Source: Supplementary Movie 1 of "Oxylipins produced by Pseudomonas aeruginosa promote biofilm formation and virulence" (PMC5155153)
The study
P. aeruginosa has a diol synthase activity that converts oleic acid into two oxylipins, 10-HOME and 7,10-DiHOME. The authors test what these compounds do in the bacterium's motility, surface growth and infection of hosts, using strain PAO1 and ΔDS, a mutant lacking the diol synthase genes PA2077 and PA2078.

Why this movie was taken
To look directly at twitching (type IV pilus-driven surface motility) under the microscope. According to the text, the bacteria are ΔDS, here supplied with 10-HOME (concentration not given for the movie); a second movie is the control without it. Twitching medium solidified on a coverslip was stab-inoculated down to the bottom, kept 6 h at 37 °C, then inverted and filmed at the edge of the bacterial population. Single greyscale view, no fluorescent marker described. Playback is accelerated 4x; frame interval, duration and scale are not stated. About half of the 562 frames are duplicates.

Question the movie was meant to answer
How do the bacteria at the edge move and spread when 10-HOME is present, compared with the control?

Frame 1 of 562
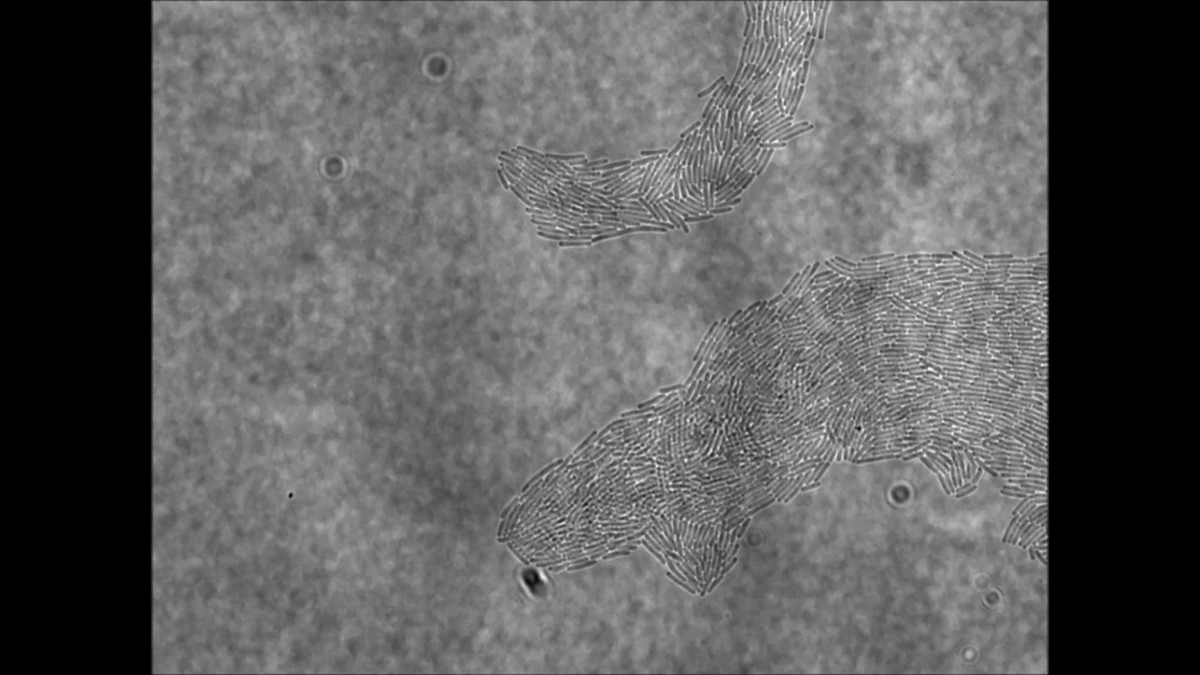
These are ΔDS cells of P. aeruginosa, which lack the diol synthase and cannot make 10-HOME from oleic acid themselves, so the supplied 10-HOME can be tested without the cells' own production. They are spreading in the thin space between coverslip and twitching medium. In earlier work on this species, type IV pili extended from the cell poles, gripped a surface or neighbouring cell, and retracted through the PilT motor, dragging the rod along its long axis; lateral contacts and matrix, including extracellular DNA, helped cells travel together as rafts. Pili and matrix are not resolved here, so their action must be inferred from cell movement. The experiment asks whether 10-HOME changes how this edge moves and spreads, which needs the untreated movie for comparison.

The population is already organised into cohesive rafts: a narrow curved one and a much broader one, with almost no solitary cells on the open surface. The rods lie side by side, apparently in a single layer, and mostly align with the local raft axis. That order breaks into differently oriented domains in the broad raft's bend, and small groups of cells point outward along its flank, probably as budding side branches. A single frame cannot show who is moving.

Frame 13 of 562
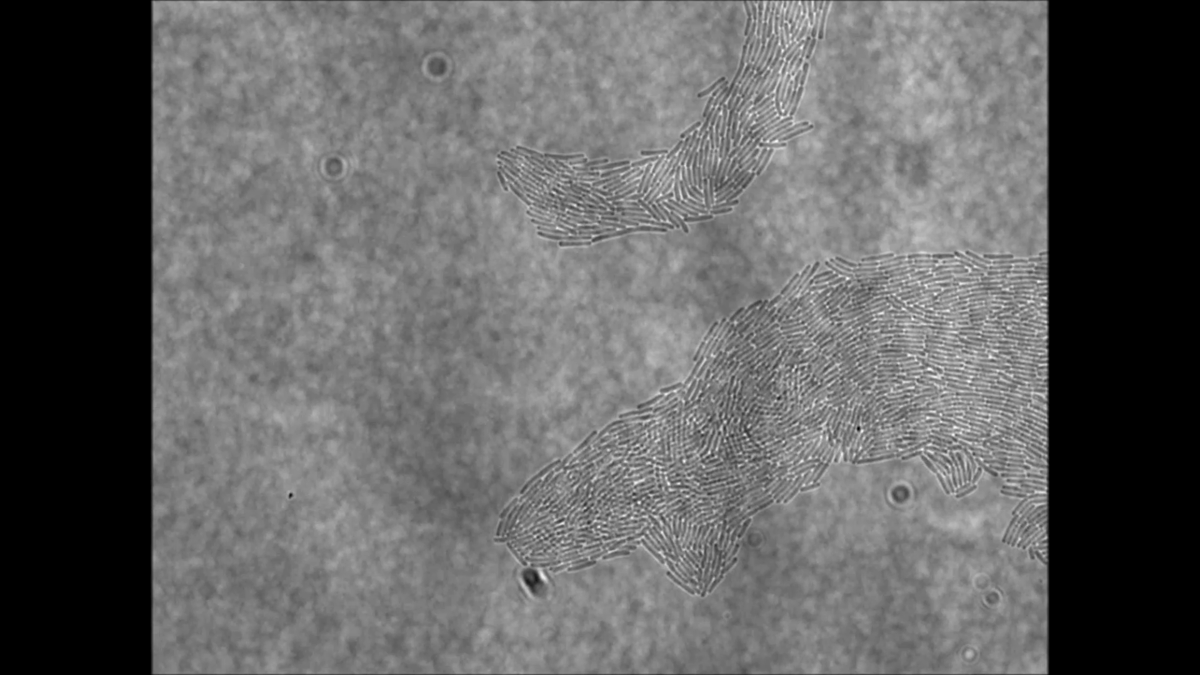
Both rafts keep their shape and their fronts barely move over this short interval. Their outlines, the outward-pointing groups on the broad raft's flank and the misaligned domains in its bend all persist. The leading cells may have edged forward, but by no more than a fraction of a cell width, too little to call an advance. Inside the broad raft's rear half, however, the files just within the outer flank slip toward the front by about a third of a cell width, while the rods lining that flank do not go with them. No cell leaves either raft to explore the bare surface.

The pili therefore need not be idle where the outline is still. About half the frames are duplicates, so only a handful of distinct moments are covered, and the real time between them is unknown. Cells inside the raft may be moving while those at its rim are held back, probably by neighbours or by the medium pressing on the coverslip. Whether 10-HOME contributes cannot be judged without the control.

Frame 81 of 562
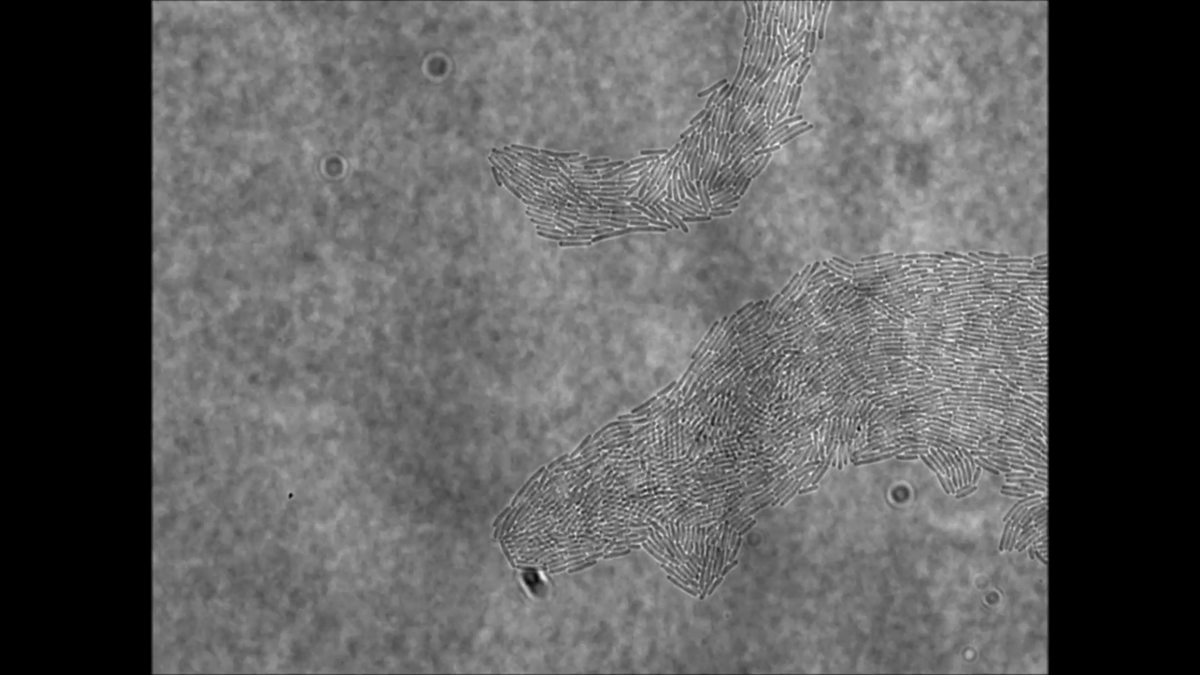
Cells inside the broad raft stream toward its front. In the rear half, files just within the outer flank slip forward by about half a cell length, deeper files by roughly one cell width, and the rods lining the outer flank hardly at all. The front half follows more slowly, so its blunt end gains less than the narrow raft's tip, where cells at one corner creep forward together by more than one cell width and the tip becomes more pointed. On the inner side of the broad raft's bend, between the side bud and the small palisade behind it, a few rods slide outward pole-first by more than one cell width and start a new bulge. The side bud barely extends.

The internal motion is therefore mostly one-way, and it outruns the front. Type IV pilus retraction by many cells probably drives it; pressure from cells behind could add to it. Growth could also push, but at ordinary playback rates, 4x acceleration would make this interval only about ten seconds, too short for much elongation. No cell leaves alone, so adhesion to neighbours still holds. The control is needed to tell whether 10-HOME affects this.

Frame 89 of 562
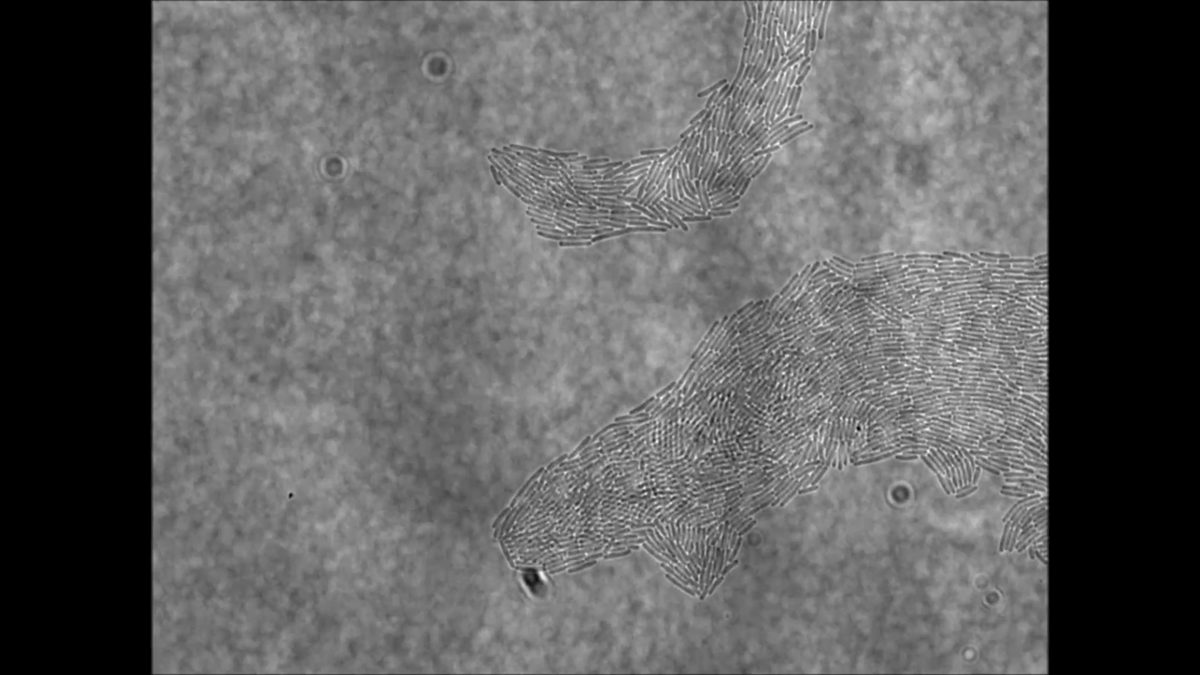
Neither raft's front gains clear ground in this brief interval. The narrow raft keeps its pointed tip without extending it, the side bud holds its fan of cells, and no cell breaks away. Behind the fronts, the files just inside the broad raft's outer flank still slip forward by roughly a third of a cell width. The cells therefore keep moving while the outline appears to pause, and in the front half the fine pattern flickers slightly without any cell that can be followed to a new position.

Cell orientation may help explain why the stream does not show at once as an advance: at the broad raft's blunt end some rods lie along the edge instead of pointing outward. Because type IV pili act at the poles, such cells would probably pull sideways and cap those behind them.

The crosshatched texture of the front half suggests overlapping or tilted cells, so my first note's single layer may hold only in the narrow raft, along the rims and where the files are clear.

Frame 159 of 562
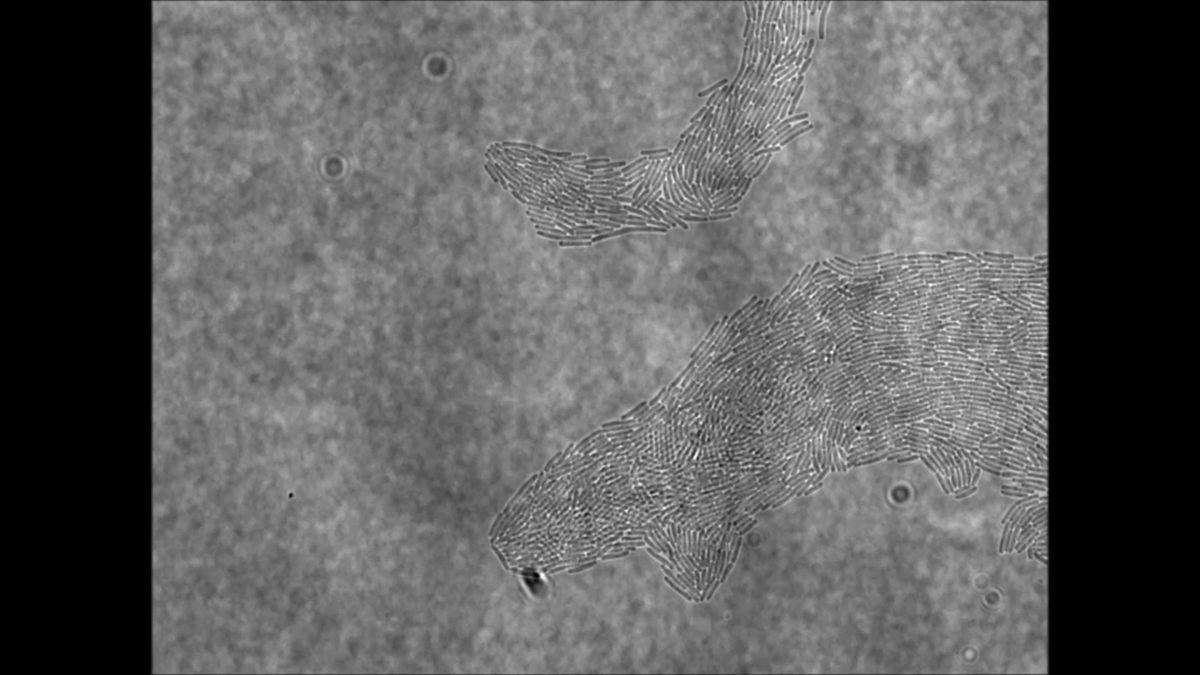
Both rafts creep outward again. The narrow raft's tip gains up to about one cell width, and its rods now form a more compact point while the rear corner stays put. The broad raft's blunt front gains at least as much across its middle, part of it in a quick step late in the interval. On the side bud, cells beside the apex draw nearly level with the leaders, blunting it. Behind the broad front, the files inside the outer flank continue to stream forward, by nearly half a cell length, so followers probably supply much of this advance.

The broad front advances although rods still lie along its edge: these rods may slow the advance, but they do not block it. Unsynchronised pilus retractions could produce this slow, local progress, with push from the streaming cells behind as an alternative.

In the narrow raft's stem, a slit opens beside a long rod on the outer flank as the cells next to it move away while it keeps its place. Lateral contacts there can therefore loosen, yet no cell leaves. Cohesion seems to allow neighbours to separate and slide without dispersing; any role of 10-HOME still needs the control.

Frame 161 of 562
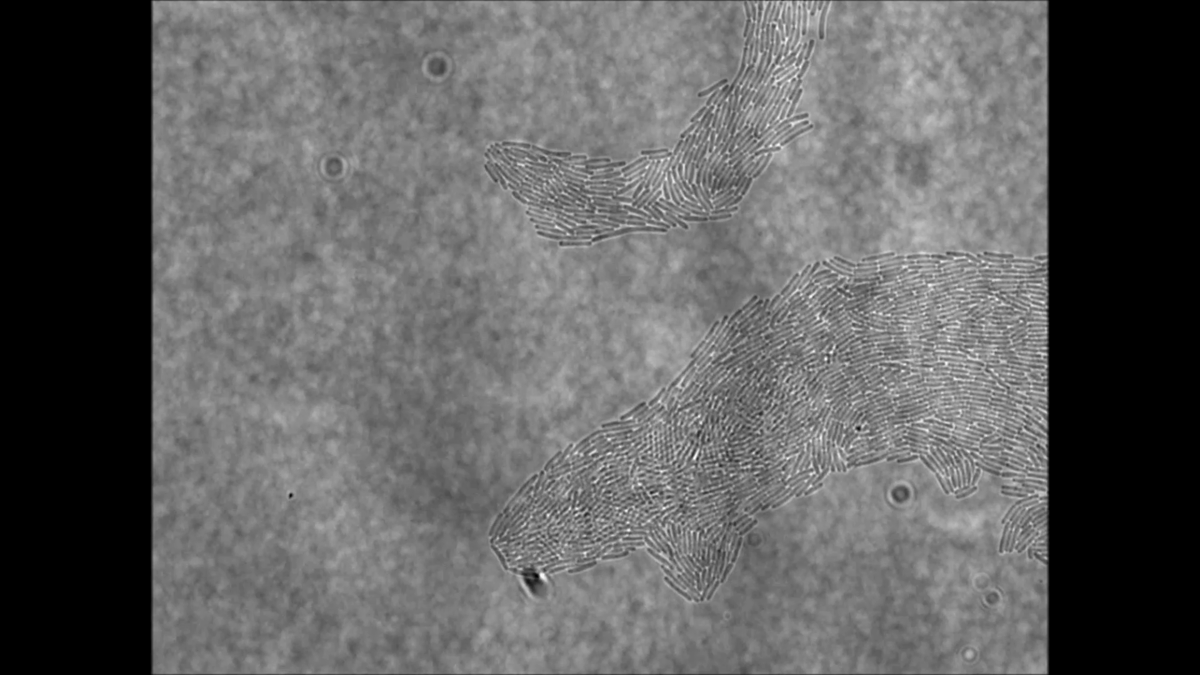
The rafts did not visibly change: across these two frames, at most one or two distinct moments, both fronts, the side bud and the surrounding bare surface stay as they were. The cells moved less than can be resolved, which fits slow or intermittent creep but says nothing about whether individual pili are extending or retracting.

The slit in the narrow raft's stem is still open, with its outer rod or two neither pulled back against their neighbours nor released. The loosened contact is therefore not a one-frame flicker, though this interval is too short to show whether it lasts. Those rods are probably still held at their ends or by unseen matrix. Nothing here bears on the effect of 10-HOME.

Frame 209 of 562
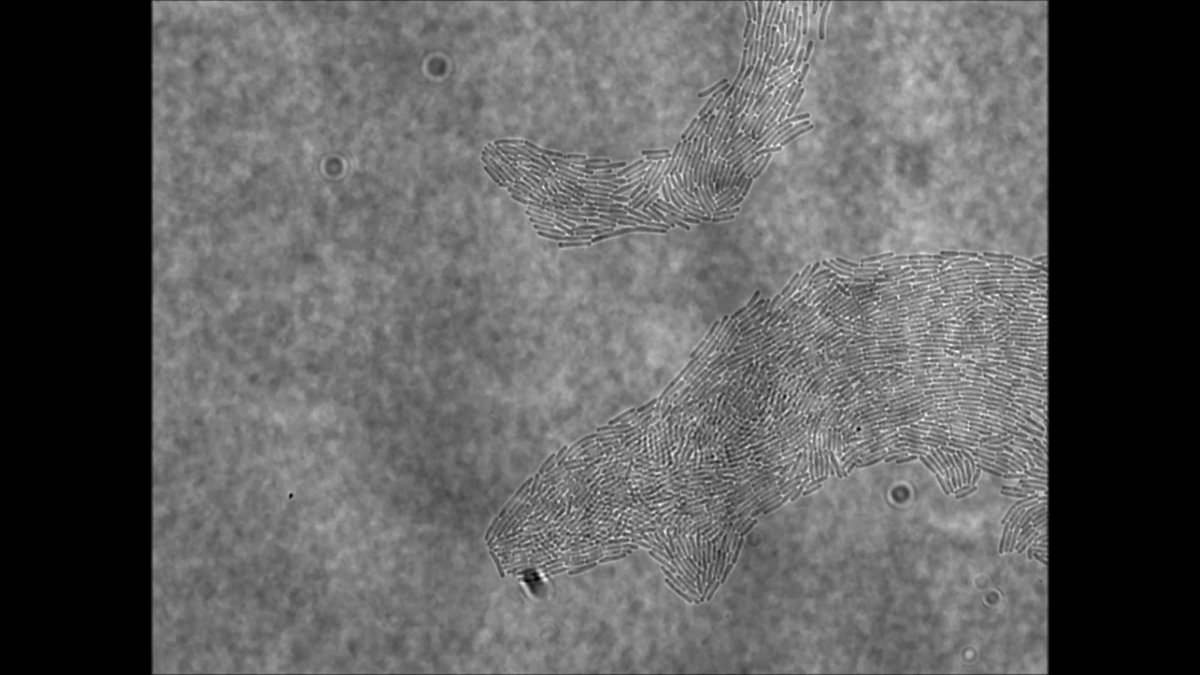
The broad raft's cells stream toward the front while its outer border stays still. In the rear half, files just inside the upper flank slip forward by about two cell widths, those deeper in the raft by less, and the rods lining the flank keep their places. The motion is overwhelmingly one-way, with little shuffling back. Poles pulling mainly toward the front, or cells pressing from behind, could produce it; drag from the medium along the rim would leave the border rods behind.

Part of the stream is diverted at the bend. On its inner side, the bulge beside the side bud pushes out by slightly more than one cell width, its rods now standing side by side as a short palisade. On the sloping shoulder one rod projects pole-first, still attached at its base. At the blunt front, rods along the edge shift outward and toward its lower corner, so they slide rather than simply block. The narrow raft's tip gains about half a cell width and becomes rounder as neighbours catch up with its leaders, while the side bud barely advances.

The stem slit remains open, so its loosened contact lasts. Still no cell leaves, so local exploration has not become dispersal.

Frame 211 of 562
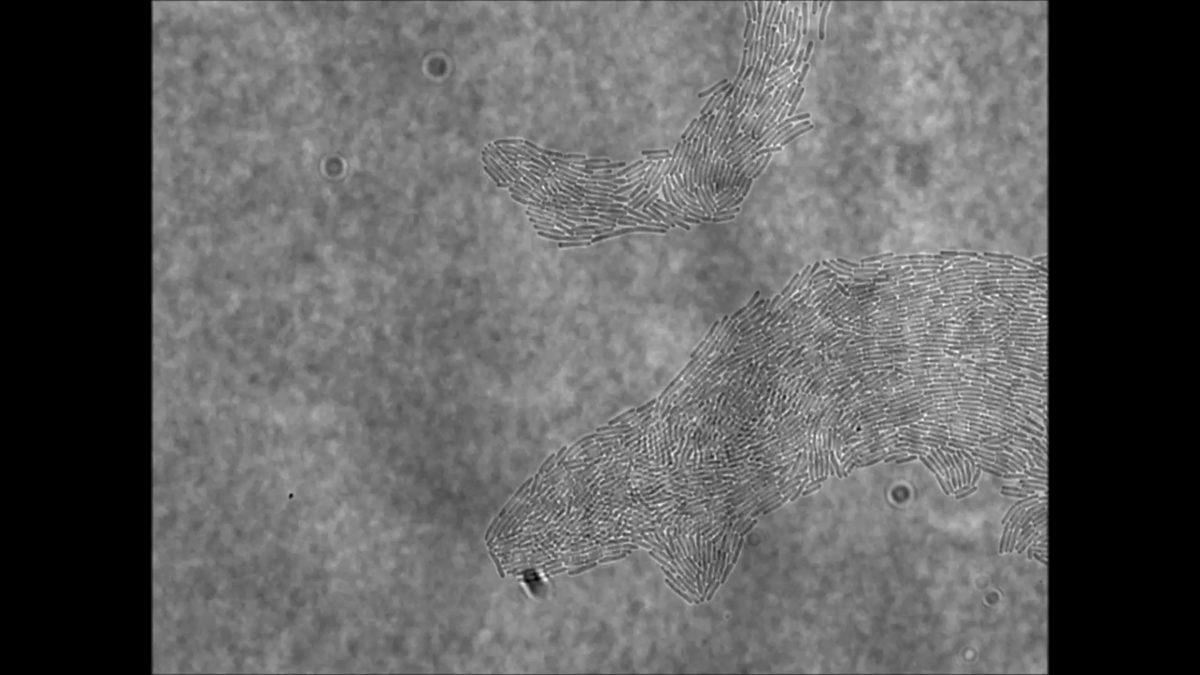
The rafts did not visibly change over these two frames. The rod projecting pole-first from the broad raft's shoulder neither extends nor withdraws, the stem slit stays open, and no front advances. The forward streaming seen in the rear half over the previous interval is therefore too slow to resolve in one or two distinct moments, which says nothing about whether individual pili are pulling.

In that rear half, the rods lie end to end in nearly parallel files and can be told apart individually, so the single layer probably extends through this region too. Such files let cells slip lengthwise with little sideways displacement. On the inner flank, a small palisade of rods points outward with another rod lying across its tip. As at the blunt front, this cap probably slows outgrowth, but the palisade does not move here to test that.

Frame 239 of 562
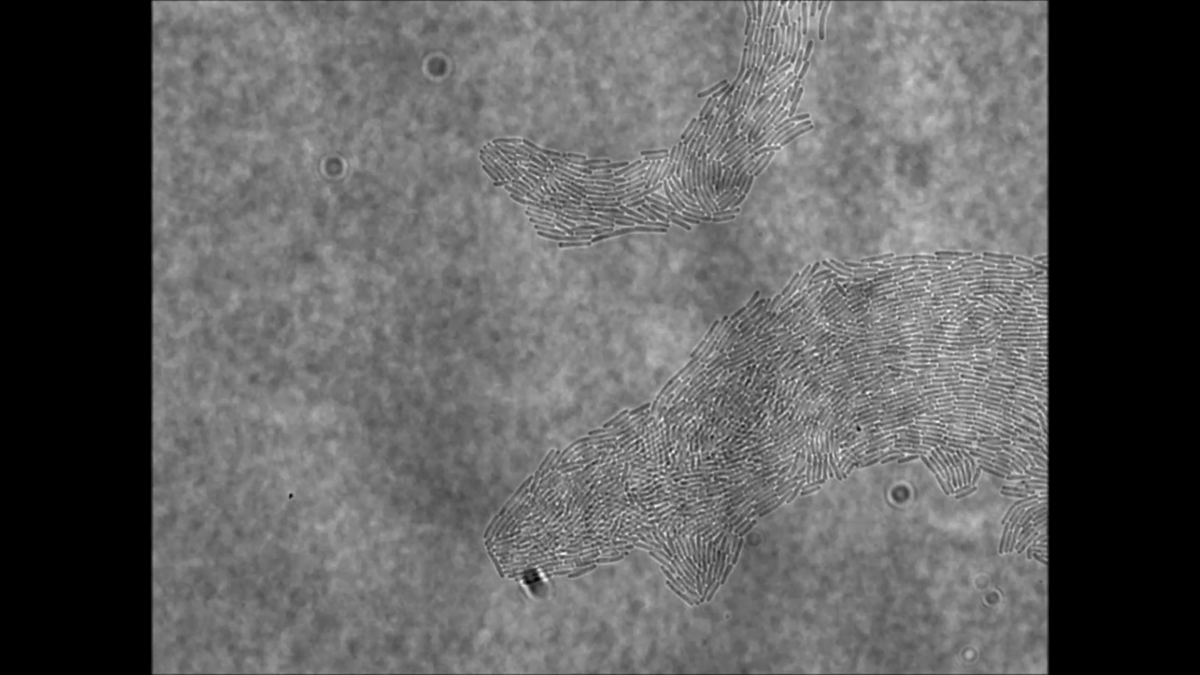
Cells keep flowing through the broad raft's bend while its margins hardly move. Files from the rear slip forward by about one cell width just inside the outer flank and by less toward the inner flank, then turn with the bend toward the front, where they slow. Domains of differently oriented rods remain recognisable even as cells move, so the arrangement outlasts the position of any one cell. Because little of this motion is backward, pilus pulls do not simply cancel; they probably favour the front, or the cells are pressed from behind.

The narrow raft's tip gains about half a cell width at most, and so does the broad front. The shoulder's projecting rod stays put and the stem slit remains open. The capped palisade does not advance, but neither does the side bud, whose rods point outward without an obvious cap. I therefore leaned too heavily on capping; unseen adhesion, or resistance from the medium pressing on the coverslip, may also restrain outgrowth. The unmoving rods along the outer flank fit such resistance at the rim.

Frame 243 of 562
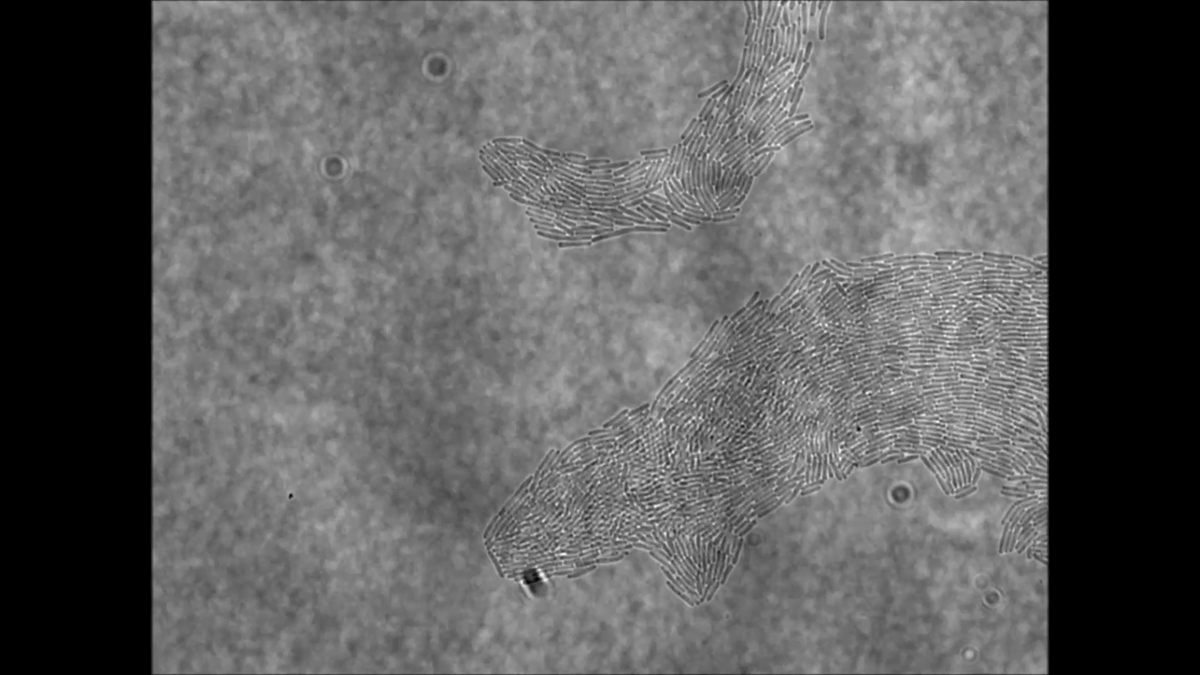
The rafts did not visibly advance or rearrange in this interval, which holds only two or three distinct moments. Both fronts, the side bud and the capped palisade keep their positions, the shoulder's projecting rod and the stem slit persist, and no cell leaves. Slight changes in contrast between cells in the bend are too small to count as movement.

In the rear half, the files are not perfectly parallel: beneath the shoulder, a few rods lie at a steep angle to their neighbours, and farther back the files bend around a small swirl. Both misfits stay put here. Such packing faults are expected where stiff rods must follow a curved raft, and they probably obstruct lengthwise slipping locally, though nothing moves enough here to test that. This stillness does not show that pili are inactive, nor that 10-HOME restrains the cells.

